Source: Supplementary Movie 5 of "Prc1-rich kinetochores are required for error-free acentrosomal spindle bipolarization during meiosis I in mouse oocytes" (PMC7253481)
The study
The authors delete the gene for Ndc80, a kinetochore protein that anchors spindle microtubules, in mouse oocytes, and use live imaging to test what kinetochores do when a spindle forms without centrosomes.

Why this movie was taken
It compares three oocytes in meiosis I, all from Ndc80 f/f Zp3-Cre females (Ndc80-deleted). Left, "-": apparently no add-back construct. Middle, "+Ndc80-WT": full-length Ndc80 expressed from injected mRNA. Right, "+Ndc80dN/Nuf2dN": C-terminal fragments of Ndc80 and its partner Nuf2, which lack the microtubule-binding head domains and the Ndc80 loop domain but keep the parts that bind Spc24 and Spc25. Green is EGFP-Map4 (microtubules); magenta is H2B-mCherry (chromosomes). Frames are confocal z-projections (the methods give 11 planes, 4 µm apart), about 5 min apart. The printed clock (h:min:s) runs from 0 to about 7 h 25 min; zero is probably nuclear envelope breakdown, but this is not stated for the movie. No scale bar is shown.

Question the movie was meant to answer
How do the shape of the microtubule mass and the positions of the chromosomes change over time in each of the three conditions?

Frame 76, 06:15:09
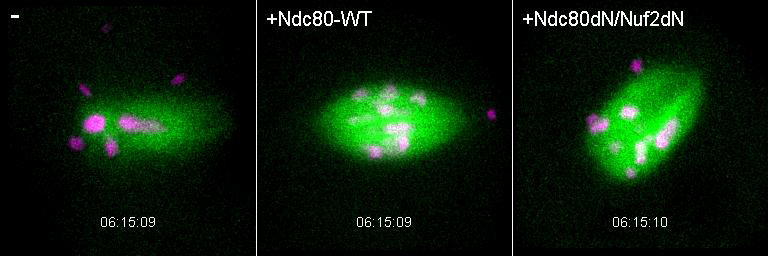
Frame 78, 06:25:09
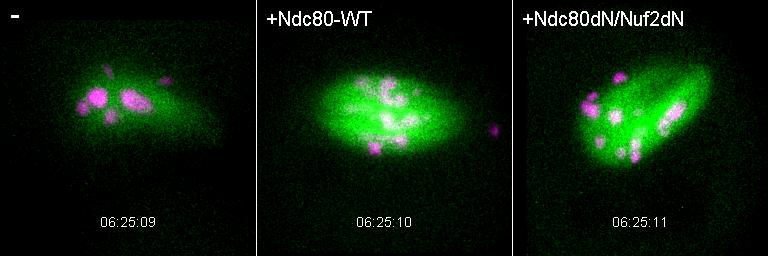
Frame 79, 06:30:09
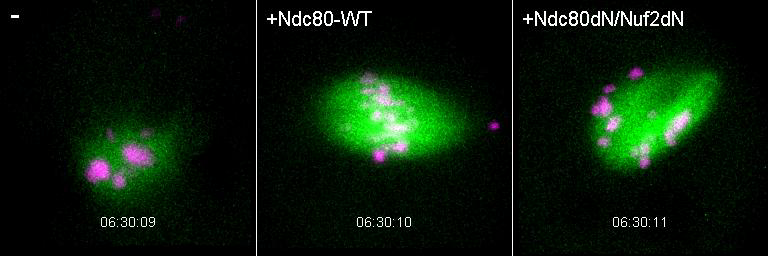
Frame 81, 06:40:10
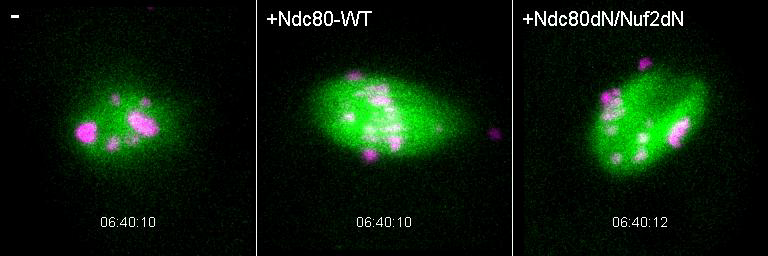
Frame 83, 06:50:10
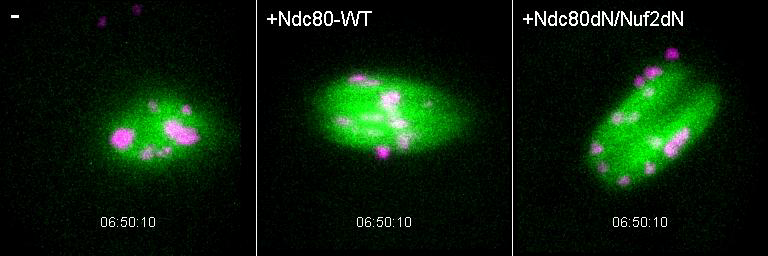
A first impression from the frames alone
After hours of dim, shifting microtubules, polymer concentrates abruptly as a long-lived chromosome clump breaks up. Seen: EGFP-Map4 is dim at 06:20-06:30, modest at 06:55, and very bright and rounded at 07:10. The two large clumps, still compact at 06:55, change in the same short window: the outer one becomes a file that separates, and the inner one becomes a bar at the opposite edge. Total H2B-mCherry hardly changed (note 17), so focus alone is unlikely to explain it. The supplied summary says the deleted oocyte in Movie 1 also rounds up and brightens, by about 06:47, before becoming two-ended after about 08:15. Inference: a similar late time in two oocytes suggests a timed switch in microtubule stability or crosslinking, perhaps driven by the cell cycle, rather than gradual sorting. It comes shortly before the undeleted control enters anaphase. Clump breakup could result from stronger microtubule forces or from a change in chromosome cohesion.

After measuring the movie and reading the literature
Late microtubule brightening is exit from meiosis I
The sudden brightening and rounding of the microtubule mass in the Ndc80-deleted egg cell is real, and it most likely marks the passage from the first into the second meiotic division, which the source paper already defines and scores in other such cells and shows in its own movies.

What cannot be tested comes first: this oocyte carries no marker of division, the movie stops at 07:25 and no cell-cycle drug was used. Its exit from meiosis I is inferred.

The event is real. EGFP-Map4 in the brightest region is steady for hours (145 ± 8), sinks to 111 at 06:30 and reaches 248 by 07:10; the other two oocytes of the movie do nothing similar. H2B rose during the first part, when the stage was recentring, but is flat during the second half. The display saturates from about 07:05, so the peak is unknown. The outer clump stretches at 07:05 and lies in pieces by 07:10-07:15; the inner one becomes a bar. This two-clump form began only around 06:00.

The steps before the burst explain it best. From about 05:50 microtubule arms retract, chromosomes are drawn inward and the mass dims and shrinks. The Methods use these signs to define anaphase I in such oocytes, after a referee complained that it was not obvious. The Movie 1 deleted oocyte runs through the same order about 20-25 minutes earlier, making 2 of 2 independent deleted oocytes. Movie 3 is the Movie 1 oocyte with transmitted light, matching in 5 of 5 frames tested. It cleaves, and brightens 50-65 minutes after the authors' anaphase zero, before a bipolar MII spindle appears. Figure 1b and the securin plot put exit at this time. The figures of this add-back design, 1e and Supplementary 5b, show only 5.5 h, before the burst.

Several measurements weaken a stronger claim. In Movie 1 summed green at the burst is below an earlier MI value (1,262 against 1,598), so concentration is shown but extra polymer is not. That oocyte had earlier swings of 73 against a burst of 138. An siPrc1 oocyte brightens slowly without dividing in the frames viewed, so brightness alone does not prove exit. Both undeleted oocytes brighten locally within 10-15 minutes of separation, so late telophase remains a rival to MII entry.

The first reader was probably right about cell-cycle timing, but placed it ahead of anaphase by comparing with the undeleted control. Deleted oocytes lack checkpoint proteins at kinetochores and exit early. The WT and dN oocytes show no division by 07:25, as expected.

The event is already in the source paper. Only the size of the dip and overshoot was not found in print, and two clipped oocytes cannot establish it.

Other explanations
1. Late telophase brightening rather than MII entry (about 22%). For: 2 of 2 undeleted dividing oocytes gain saturated pixels within about 10-15 min of chromosome separation (Movie 1: 371 -> 2,196, frames 93 -> 97; Movie 6: 1,487 -> 2,291, frames 178 -> 181), and the Movie 1 control dims again in MII. Against: in the Movie 1/3 deleted oocyte the burst comes about 50-65 min after scored anaphase onset and persists through MII. Either way it is MI exit.
2. A switch within MI before anaphase (about 4%). Against: inward collapse and shrinkage, the authors' anaphase signs, come first. Not excluded, since this oocyte's division was not imaged.
3. Focus, rotation or recentring as main cause (about 2%; may contribute at frames 79-82). Against: H2B flat at frames 83-89 here, and falling in Movie 1 while green rises.
4. Display rescaling (<1%). Against: the other panels do not jump; display does clip the peak.
5. Slow brightening or gradual sorting within MI (about 2%). For: the siPrc1 oocyte of Movie 6. Against: speed here, 129 in 7 frames against 23 before.

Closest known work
Nearest: PMC7253481 (source; opened). Same genotype, same exit from MI, scored in sets of oocytes, with securin. Left over: only the amplitude of the late Map4 dip and rise.
PMC3659288 (opened, passages): Hec1/Ndc80 knockdown in mouse oocytes; clumped chromosomes and stalled spindle assembly at 8 h, cyclin B2 loss. No MI-exit burst in the passages read; the source paper finds cyclin B2 intact in its knockout.
PMC6168559 (opened, passages): normal mouse oocytes; Cdk1 inactivation triggers anaphase, and chromosomes aggregate into condensed clusters at its end. Same step; no Ndc80 loss, no brightness burst in what I read.
PMC4418673 (opened, passages): normal MI exit involves partial Cdk1 inactivation, then reactivation with rapid rebuilding of a bipolar spindle. Supports dim-then-rebuild; different treatment (nicotinamide).
Other hits seen only as titles and abstract openings.

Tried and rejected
Focus alone: rejected (H2B flat at frames 83-89), though it may add to frames 79-82. Movie-wide display change: rejected (other panels rise at most 24-27). Ordinary fluctuation: rejected here (129 vs 23), less cleanly in Movie 1 (138 vs 73). Movie 3 as an independent repeat: rejected, it is the Movie 1 oocyte. Summed panel signal as a polymer measure: rejected because of saturation, cropping and projection. Saturated-pixel count as a sign specific to division: rejected, it also climbs slowly in the siPrc1 oocyte. First script failed on a missing module, rerun in a check.

